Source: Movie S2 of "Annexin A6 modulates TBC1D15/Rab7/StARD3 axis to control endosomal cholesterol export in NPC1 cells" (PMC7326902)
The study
The authors work with Chinese hamster ovary (CHO) cells, including the M12 line, which lacks functional NPC1, a protein needed for export of cholesterol from late endosomes and lysosomes. They change the level of annexin A6 (AnxA6), a calcium-dependent membrane-binding protein, and examine late endosomes and cholesterol handling.

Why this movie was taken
It shows live CHO M12 cells transfected with siRNA against AnxA6 (label "CHO M12 siAnxA6"); a separate movie shows control siRNA. Cells were kept in lipoprotein-deficient serum, given LDL carrying BODIPY-cholesteryl linoleate for 2 h, then chased for 24 h before filming. The single greyscale channel is BODIPY-cholesterol fluorescence derived from that LDL; the authors take the bright spots as labelled late endosomes. Cell outlines and nuclei are not marked. Confocal imaging at 37 °C, 63x water objective, one frame every 370 ms; the printed clock runs from 0.00 to 76.59 s. No scale bar is given.

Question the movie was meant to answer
How do the BODIPY-cholesterol-labelled late endosomes behave over time in NPC1-deficient cells treated with AnxA6 siRNA?

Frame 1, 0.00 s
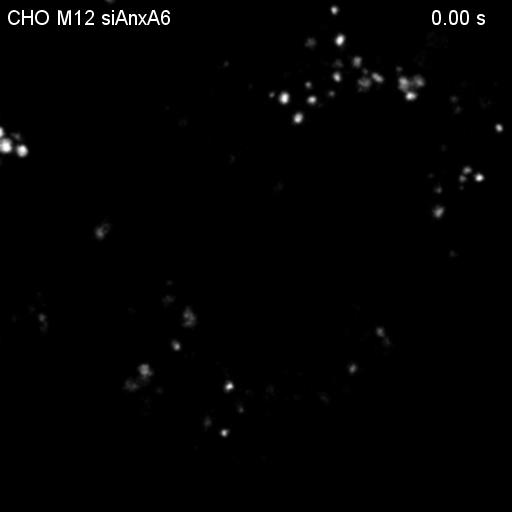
These CHO M12 cells have taken up LDL and delivered it to late endosomes and lysosomes, where acid lipase normally frees cholesterol from its esters. NPC2 then passes it to NPC1 in the limiting membrane for export to the ER and plasma membrane. Without functional NPC1 that exit is blocked, and in other NPC1-deficient cells the loaded late endosomes become sluggish and gather near the nucleus. Rab7 and its effectors link these organelles to dynein and kinesin on microtubules, and also to the ER. AnxA6 binds cholesterol-rich late endosomal membranes and, in other work, is tied to cholesterol retention there. The experiment therefore asks how the organelles behave when AnxA6 is depleted.

After the 24 h chase, BODIPY-cholesterol is still concentrated in discrete puncta, with little signal visible between them, as expected if much of it remains in late endosomes. Some of it could sit in lipid droplets, which this single channel cannot exclude. Many late endosomes stand apart, while others touch in small clusters; several lie in an arc beside a large unlabelled area, possibly a nucleus. Unequal brightness probably reflects differences in cargo and focal depth. One frame cannot show whether these organelles are moving or tethered.

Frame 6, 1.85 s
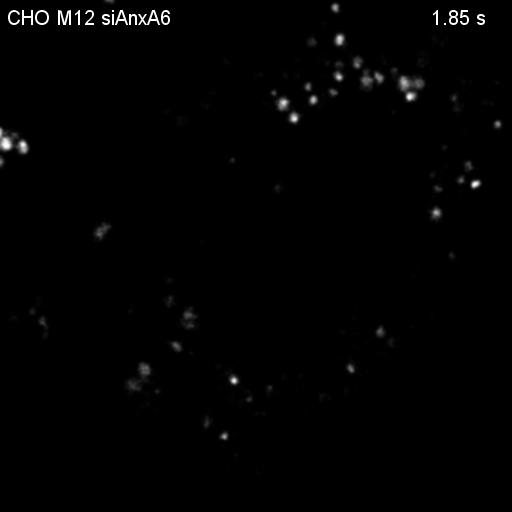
The late endosomes are not frozen. Over 1.85 s most only jiggle in place, but a few make small, separate displacements. One bright late endosome below the large unlabelled area shifts toward that area within the first second, then pauses. A dimmer neighbour stays put until about 1.1 s, then moves in a similar direction. In the small trio at the far side, the brightest organelle edges away from one partner, while two bright endosomes in the arc draw closer without merging. The differing directions and timing argue against whole-cell or stage drift.

This stop-and-go pattern fits brief motor pulls on microtubules, with tethers or opposing motors halting each move, though such short shifts could also be cytoplasmic agitation. The tight cluster in the arc holds together, suggesting contact or shared tethering. No organelle makes a long run, and nothing here yet shows an effect of AnxA6 depletion without the control.

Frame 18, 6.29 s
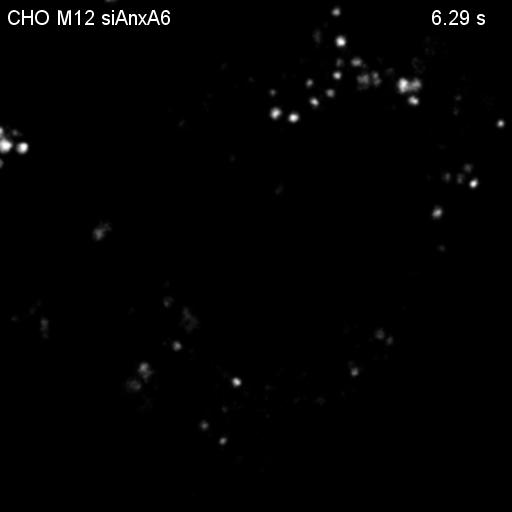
Motion in the siAnxA6 cells comes from individual late endosomes acting separately, while the overall arrangement holds. In the bright pair at the inner end of the arc, one late endosome creeps steadily away from the rest of the arc and toward the large unlabelled area by just over its own diameter, while its partner swings the other way and returns by 6.29 s. That reversal could reflect opposing dynein and kinesin, but also an elastic tether or a bending microtubule.

A dim late endosome moves gradually toward the small trio over the whole interval, and another, farther from that trio, starts toward the large unlabelled area only after about 3.3 s. In the tight arc cluster, one bright member edges away, so that contact is looser than it first seemed. Beside the bright endosome below the unlabelled area, a faint one appears near 4 s and travels away by about two diameters, the clearest candidate for motor transport here. It may have budded off or simply passed by; focus changes prevent a choice.

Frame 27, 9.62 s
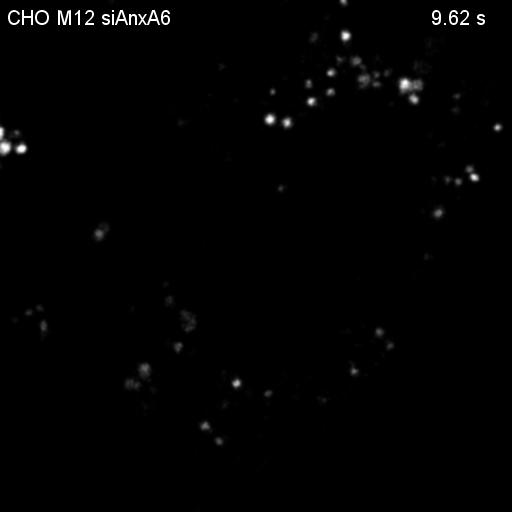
The late endosomes still move individually, but neighbours can share a movement. The bright pair at the inner end of the arc shifts together, away from the rest of the arc, by about half a diameter, mostly after 8.5 s. Two late endosomes at the arc's outer side instead move gradually outward, and several between these groups barely move. Opposite directions within one region point to local pulling, perhaps along different microtubules. The pair might be tethered together or riding one displaced microtubule; local cytoplasmic flow remains possible.

At the rim of the large unlabelled area, a dim late endosome travels inward by one to two diameters, slowing after about 8 s, consistent with a short dynein-driven run. Farther out, a bright endosome moves up to a dim neighbour by 8.5 s, then backs off slightly without evident fusion. The tight arc cluster still holds together. Depletion of AnxA6 therefore coexists with mostly short excursions, but its effect still needs the control.

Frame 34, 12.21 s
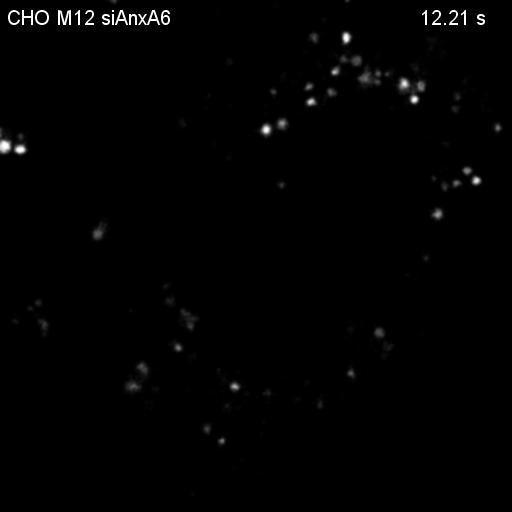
The late endosomes continue to make short, independent displacements, and contacts between neighbours prove flexible. In the bright pair at the inner end of the arc, one member moves steadily away from the rest of the arc by about its own diameter over 2.6 s, slowing at the end. Its dimmer partner shifts less and mainly sideways, so the pair pivots while its spacing stays nearly constant. That would suit a motor pulling one organelle while a membrane contact or shared tether holds the other, but two separate tracks could look the same.

The tight arc cluster, which had stayed together, now loosens: a gap opens between its bright member and the dim neighbour, while the third barely moves. Two touching late endosomes on the far side of the unlabelled area also draw apart slightly. These contacts therefore look like reversible docking rather than fusion, although out-of-plane motion could contribute. Most other organelles merely jiggle, and long runs remain absent.

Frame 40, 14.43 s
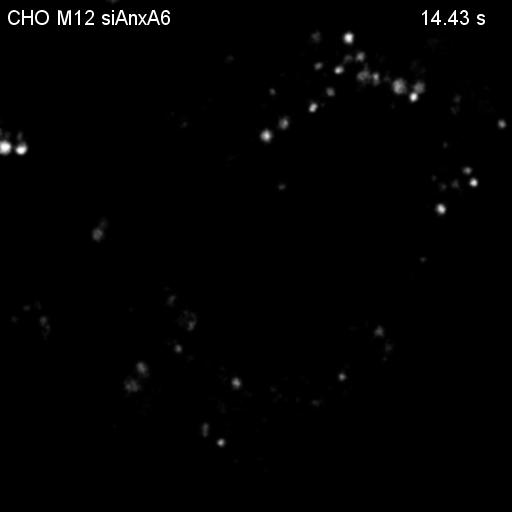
One late endosome in the arc now makes a sustained directed run while its neighbours keep to short shifts. It travels outward, away from the large unlabelled area, by about two diameters in 2.2 s without pausing or reversing. Just beneath it, a brighter late endosome creeps the other way by about half a diameter, so the two separate while another close by barely moves. Such steady, divergent motion suits motors on separate microtubules better than cytoplasmic flow. Kinesin could drive the outward run, but microtubule polarity is not visible. At least some of these cholesterol-loaded organelles therefore remain transport-competent.

In the pair at the arc's inner end, the brighter member slides inward while its partner almost holds position. Their widening gap weakens the earlier idea of a fixed tether. In the tight cluster, the small bright late endosome closes on its dim neighbour, again showing flexible contacts; the third dims and broadens, probably by shifting in focus.

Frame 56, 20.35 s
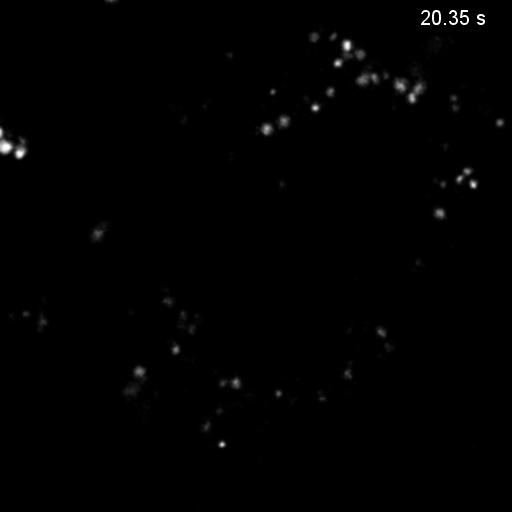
Directed transport continues in the siAnxA6 cells: the late endosome that began its outward run in the arc by 14.43 s keeps going, adding about three of its own diameters away from the large unlabelled area. It advances with little pause until about 19 s and then slows, ending near another dim organelle at the arc's outer edge. One organelle has therefore covered about five diameters in under 8 s, the kind of sustained travel expected of a motor on a microtubule, possibly kinesin, and hard to explain by thermal motion. Nearby, the brightest late endosome moves inward by about half a diameter within the first 2 s and stops. These opposed moves within one small region argue against bulk flow.

Elsewhere, late endosomes gather without evident fusion. A dim one beside the small trio brightens within about a second, probably as it enters focus, then edges closer to two members while all remain distinct. Below them, a bright late endosome moves outward by about half a diameter and is back by 16.3 s, again suggesting opposing motors or an elastic tether. The tight arc cluster stays in contact. Long runs remain the exception.

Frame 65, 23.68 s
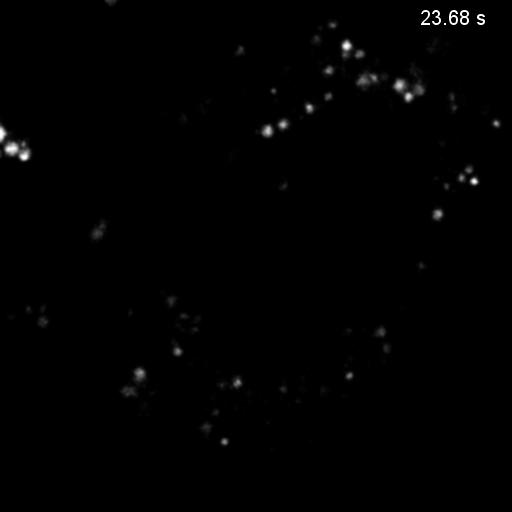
Individual late endosomes continue to move in brief, oppositely directed steps. In the arc, one bright late endosome holds position until about 21.5 s, moves toward the large unlabelled area by about its own diameter within roughly 1 s, then nearly stops. The small dim late endosome on its long outward run moves on by nearly a diameter in the first second, then slows to a creep as the other begins to move, while the brightest organelle between them stays put. This mix is hard to explain by bulk flow and fits brief engagement of dynein or kinesin on separate tracks, though without marked microtubules the motors are a guess. A dim late endosome outside the arc creeps steadily toward it.

The large bright late endosomes grouped well away from the arc, perhaps in a neighbouring cell, shift in the same direction by about half a diameter. One begins before its partner and their gap narrows, so loose tethering or shared tracks fit better than a rigid cluster; local cytoplasmic movement could also contribute. No fusion is evident.

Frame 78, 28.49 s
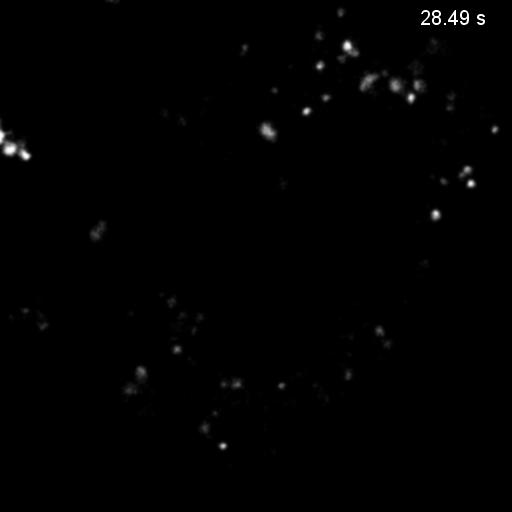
Two cholesterol-loaded late endosomes now dock. The bright pair at the inner end of the arc, whose gap had been variable, closes up by about 25.9 s into one elongated body, mainly because the member nearer the rest of the arc moves in. The joined pair then pivots by well over 45 degrees, turning fastest after about 27 s, as that member swings toward the large unlabelled area. Two lobes are still distinguishable at 27.75 s, so this looks like tethering, perhaps through Rab7 effectors and HOPS, rather than complete fusion. A kiss-and-run exchange or overlap at different depths cannot be excluded. Rotation would suit a motor pulling one partner while the other stays anchored.

Elsewhere contacts loosen: in the tight arc cluster, the largest member draws away from its dim neighbour. The small dim late endosome on its long outward run gains another one to two diameters, so since about 13 s it has covered roughly seven, slowing several times but never turning back. Another within the arc shifts by about one diameter, so transport remains individual.

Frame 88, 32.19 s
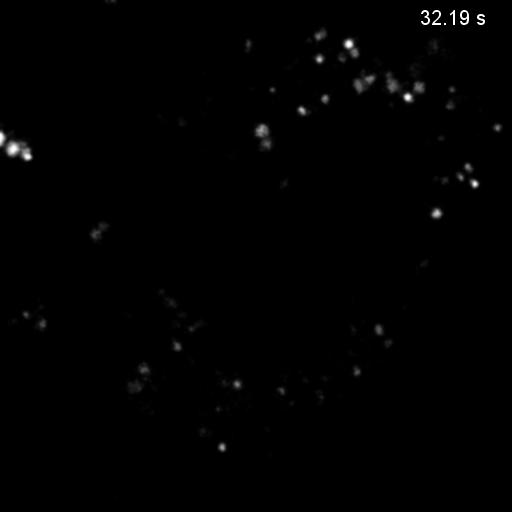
One late endosome now reverses direction. The dim organelle that had been travelling outward since about 13 s turns at about 29 s and runs inward by about three diameters, fastest between about 29.2 and 30.3 s, before stopping beside a dim neighbour. Its inward run is about three times as fast as its earlier outward travel. A smooth outward journey followed at once by a faster return suits kinesin and dynein acting in turn on one organelle, although neither motor is marked. Meanwhile a bright late endosome approaches that neighbour from the opposite side.

The docked pair at the arc's inner end parts into two organelles again, which supports tethering over complete fusion. The pair swings further during the first second, lobes reappear at 29.60 s, then it looks compact until both late endosomes are distinct at 32.19 s. The changing clarity could partly reflect rotation through the focal plane. In the arc, another elongated body also resolves into two, so it too was probably a docked pair, though fission cannot be excluded. Members of the small trio spread apart. Docking and release thus continue, with no clear fusion.

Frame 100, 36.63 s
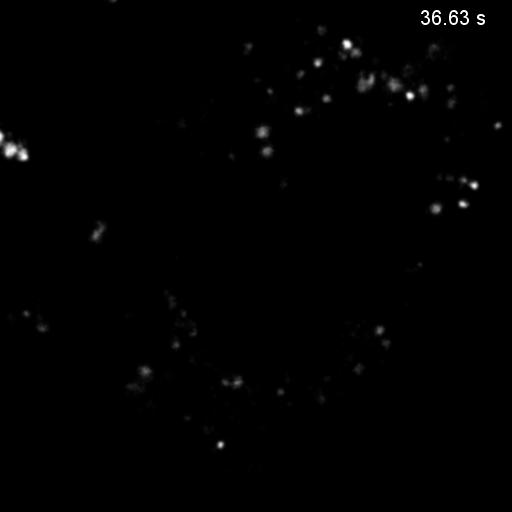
Two cholesterol-loaded late endosomes now leave their partners on directed runs, so contacts are being exchanged. In the small trio, the middle member brightens until about 34.4 s, probably by coming into focus. It then leaves almost straight, by two to three of its own diameters, toward the bright late endosome below, slowing at the end without touching it. After about 35 s another member moves into the vacated position beside the brightest one, which barely shifts. One partner leaving while another takes its place argues against a rigid tether and suits motors overcoming weak, reversible contacts.

At the arc's outer side, a dim late endosome separates from its neighbour by about 33 s and travels three to four diameters toward the large unlabelled area. It passes close to a brighter one without stopping and is fastest near the end. It is probably the organelle that reversed and halted there shortly before, so undocking is likelier than fission and the inward journey has simply resumed, presumably with dynein. Two large organelles at the arc's inner end also separate, mainly after 34.4 s. Such runs show mobility despite NPC1 loss, but attributing it to AnxA6 depletion still needs the control.

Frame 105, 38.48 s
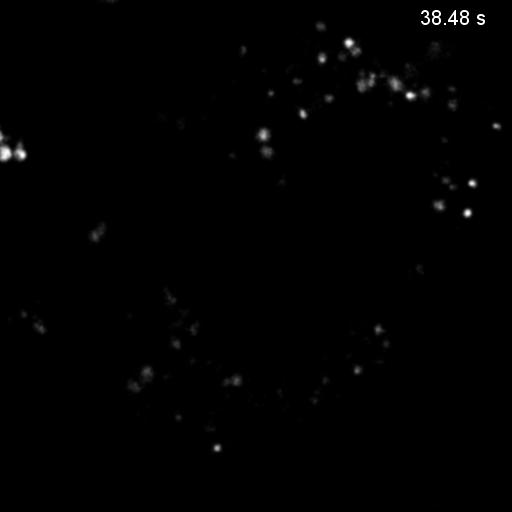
The exchange of contacts continues in the siAnxA6 cells, and some of these contacts are very brief. In the small trio, the late endosome that had just moved in beside the brightest one backs away by about its own diameter, mostly before 37.4 s, and ends near another dim organelle while the brightest barely shifts. A contact lasting only a couple of seconds looks more like a transient encounter than stable docking. The bright late endosome just below, probably the one that left the trio earlier, resumes a fairly steady move away by about one diameter, so its earlier slowing was a pause.

In the arc, a dim late endosome moves inward and stops by about 37.4 s. A brighter neighbour holds until about 37.7 s, then shifts outward by roughly half a diameter. These opposite, staggered steps again favour brief motor engagement, probably dynein and kinesin, over shared flow. The large bright endosomes far from the arc also separate slightly, so their contact is loose too.

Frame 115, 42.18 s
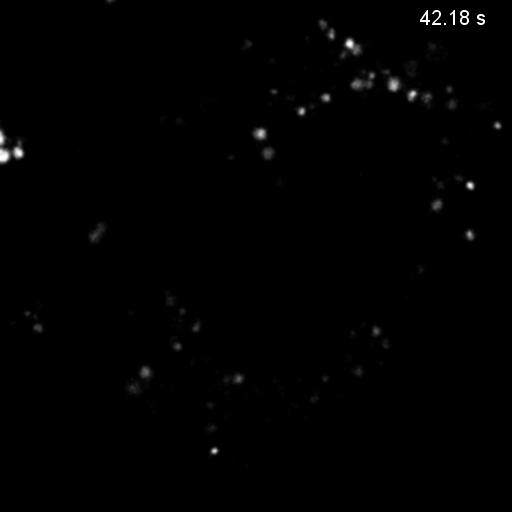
Two cholesterol-loaded late endosomes make directed runs, and one ends in a new contact. At the arc's outer side, a bright late endosome moves outward by just over two of its own diameters between 38.48 and 40.33 s. It then halts beside a dim neighbour, and the two remain distinct to 42.18 s. This rapid run and abrupt stop suit motor transport, possibly by kinesin, ending in tethering or the loss of motor pull.

The bright late endosome below the small trio continues away by about two diameters. It slows after about 39.6 s, then jumps in the last 0.7 s, so this longer journey is built from bursts. Within the trio, one dim member creeps toward the brightest while another drifts away. Below the unlabelled area, a faint late endosome that had strayed sideways appears to turn back and return by two to three diameters, mostly after 39.6 s, which suggests both directions of transport on one organelle.

In the inner arc, a late endosome looks elongated at 39.59 s with a faint spot at its side. The faint spot had already flanked it for several seconds, so a small neighbour coming and going in focus is likelier than a vesicle budding off.

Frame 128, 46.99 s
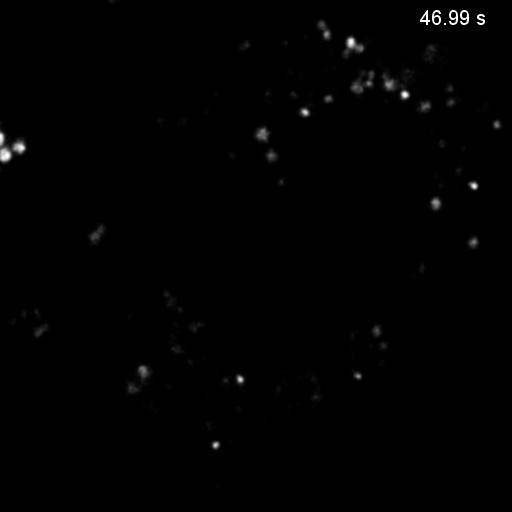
The late endosomes return to short, mostly slow moves after the earlier long runs. In the arc, a bright late endosome creeps inward along the row by roughly its own diameter, while its dimmer neighbour drifts toward the large unlabelled area, mainly after 44.4 s. Their gap widens steadily, so this contact too is reversible. Different timing and direction suit separate motor pulls or a released tether better than shared flow, although motors are a guess.

The bright late endosome beyond the small trio, probably the one that left it, advances by about another diameter until 44.4 s and then stalls, as if its motors had disengaged or it had been captured. A small bright one, the outermost below the unlabelled area, instead moves toward that area by about its own diameter, mostly after 43.7 s. In the large bright group far from the arc, one member shifts briefly, then pauses, while its partner barely moves. Even mobile organelles thus spend much of their time paused, and no fusion is evident.

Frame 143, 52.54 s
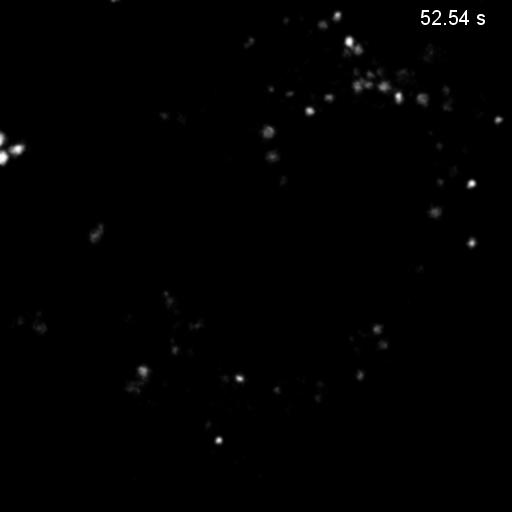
The siAnxA6 late endosomes keep undocking and creeping, with no long run. A touching pair on the arc's outer side stays compact until about 50.7 s. By 51.8 s it is two distinct organelles, the brighter now on the outer side, about one and a half diameters apart at the end. Abrupt release after a long contact suits a motor pull, perhaps kinesin, breaking a tether, though a third organelle entering focus could mimic it.

Within the arc, the brightest late endosome and its neighbour creep together toward the cluster by about half a diameter, while two organelles at the inner end shift the opposite way. This convergence excludes simple drift and suggests shared tracks or local cytoskeletal movement. Another neighbour steps outward mainly after 50.7 s. The brightest one elongates by 51.8 s, from stretching or overlap; fission is not evident.

Beside the unlabelled area, one late endosome shifts along the rim in two slow steps and dims, probably leaving focus.

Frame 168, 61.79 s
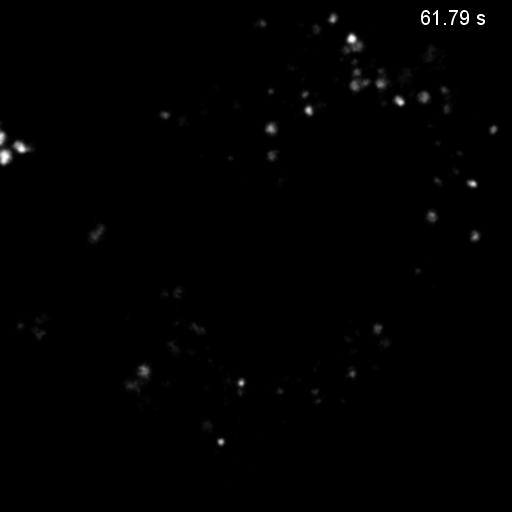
The siAnxA6 late endosomes stay mostly in place, broken by a few short steps that start at different times. The outermost bright one on the arc's far side barely moves until 55.5 s, jumps about one diameter toward the large unlabelled area by 57 s, then holds. A dim one outside the arc instead moves outward by two to three diameters, fastest between about 57 and 59 s, and slows. Such separate bursts fit brief motor engagement, perhaps dynein for the first and kinesin for the second, better than bulk flow.

Partners also change near the arc's inner end. A dim late endosome creeps roughly two diameters to the side of a bright one, which hardly shifts. On that bright organelle's other side, a neighbour almost vanishes between 57 and 59 s, probably by leaving focus, since no fusion or sudden brightening is seen. The brightest late endosome alternates between elongated and compact and changes orientation, so its earlier stretching was not fission.

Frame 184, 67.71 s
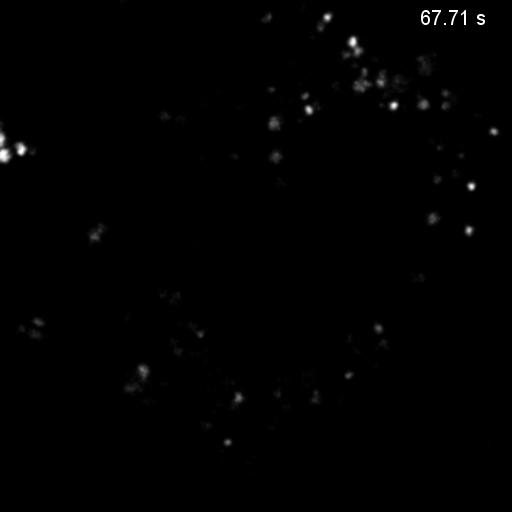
The siAnxA6 late endosomes keep shifting individually over short distances, some in one quick step and others by slow creep. On the arc's rim, one bright late endosome edges steadily toward the large unlabelled area by about half a diameter. Its dimmer neighbour stays put until about 65.9 s, then steps the same way within 2 s. The stagger argues against shared drift and suits separate brief pulls, perhaps by dynein. Below the unlabelled area, a bright late endosome creeps away from it by nearly two diameters, slowing after about 66 s. The outermost one beyond it jumps about one diameter sideways by 62.9 s, then holds, as if captured or released by its motors.

Contacts also keep forming: at the arc's outer end, a dim late endosome and a brighter neighbour close in from both sides and end touching, still as two bodies. That suits reversible docking, with no clear fusion. Mobility thus persists late in the recording, but its dependence on AnxA6 still needs the control.

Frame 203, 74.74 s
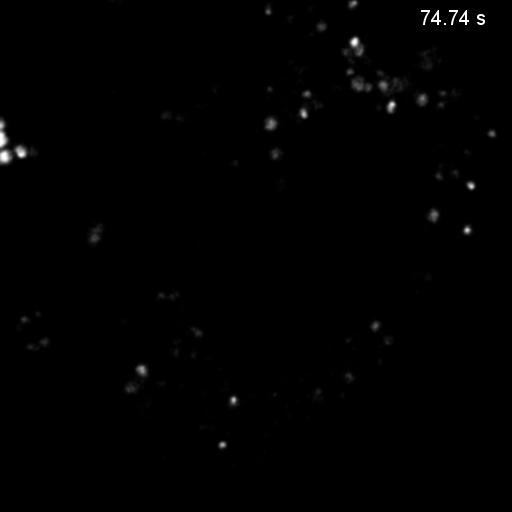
The late endosomes can still leave a partner for a directed run near the end of the recording. At the arc's outer end, the brighter member of what is probably the recently touching pair creeps away from its partner until about 72.5 s. It then accelerates and ends roughly two to three of its own diameters farther out, while the partner scarcely moves. This slow start, then burst, suits a motor pull, perhaps by kinesin, overcoming a weak tether; cytoplasmic flow should have carried both.

In the tight cluster, a small late endosome slides sideways by just over its own diameter, slowing after about 72.5 s, and another becomes distinct beside the largest, through undocking or a focus shift. At the arc's inner end, the brighter of two neighbours steps away between about 68.8 and 70 s and then nearly stops. Across the unlabelled area, a loose dim group spreads into two parts by about 71 s. No clear fusion is seen, and most organelles still hold their positions.

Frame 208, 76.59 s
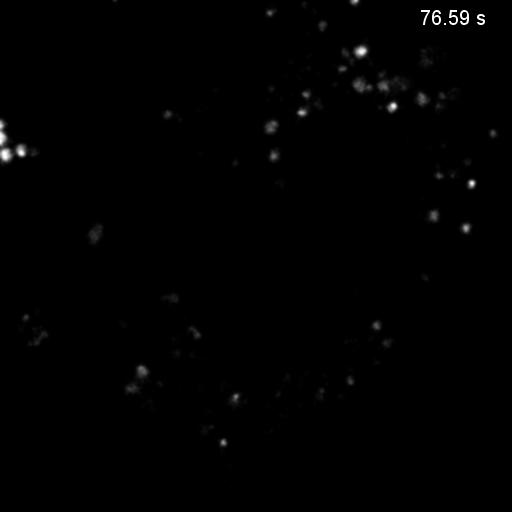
A cholesterol-loaded late endosome closes onto its neighbour as the recording ends. On the outer side of the arc, the bright member of a touching pair moves inward, toward the large unlabelled area, by about its own diameter. It slows after about 75.9 s, and its dim partner can no longer be told apart from it. This could be closer docking, overlap at different depths or the start of fusion, and earlier pairs here that looked merged came apart again. Dynein may supply the pull. Just below, a small dim late endosome creeps sideways by about one diameter, so the two do not share a flow.

Most other late endosomes hold position, and the brightest in the arc mainly changes orientation. Over 76 s, these siAnxA6 cells show intermittent transport and reversible contacts, so NPC1 loss has not abolished late endosome mobility. Whether AnxA6 depletion increases it can only be judged against the control siRNA movie, and mobility alone does not show cholesterol export.

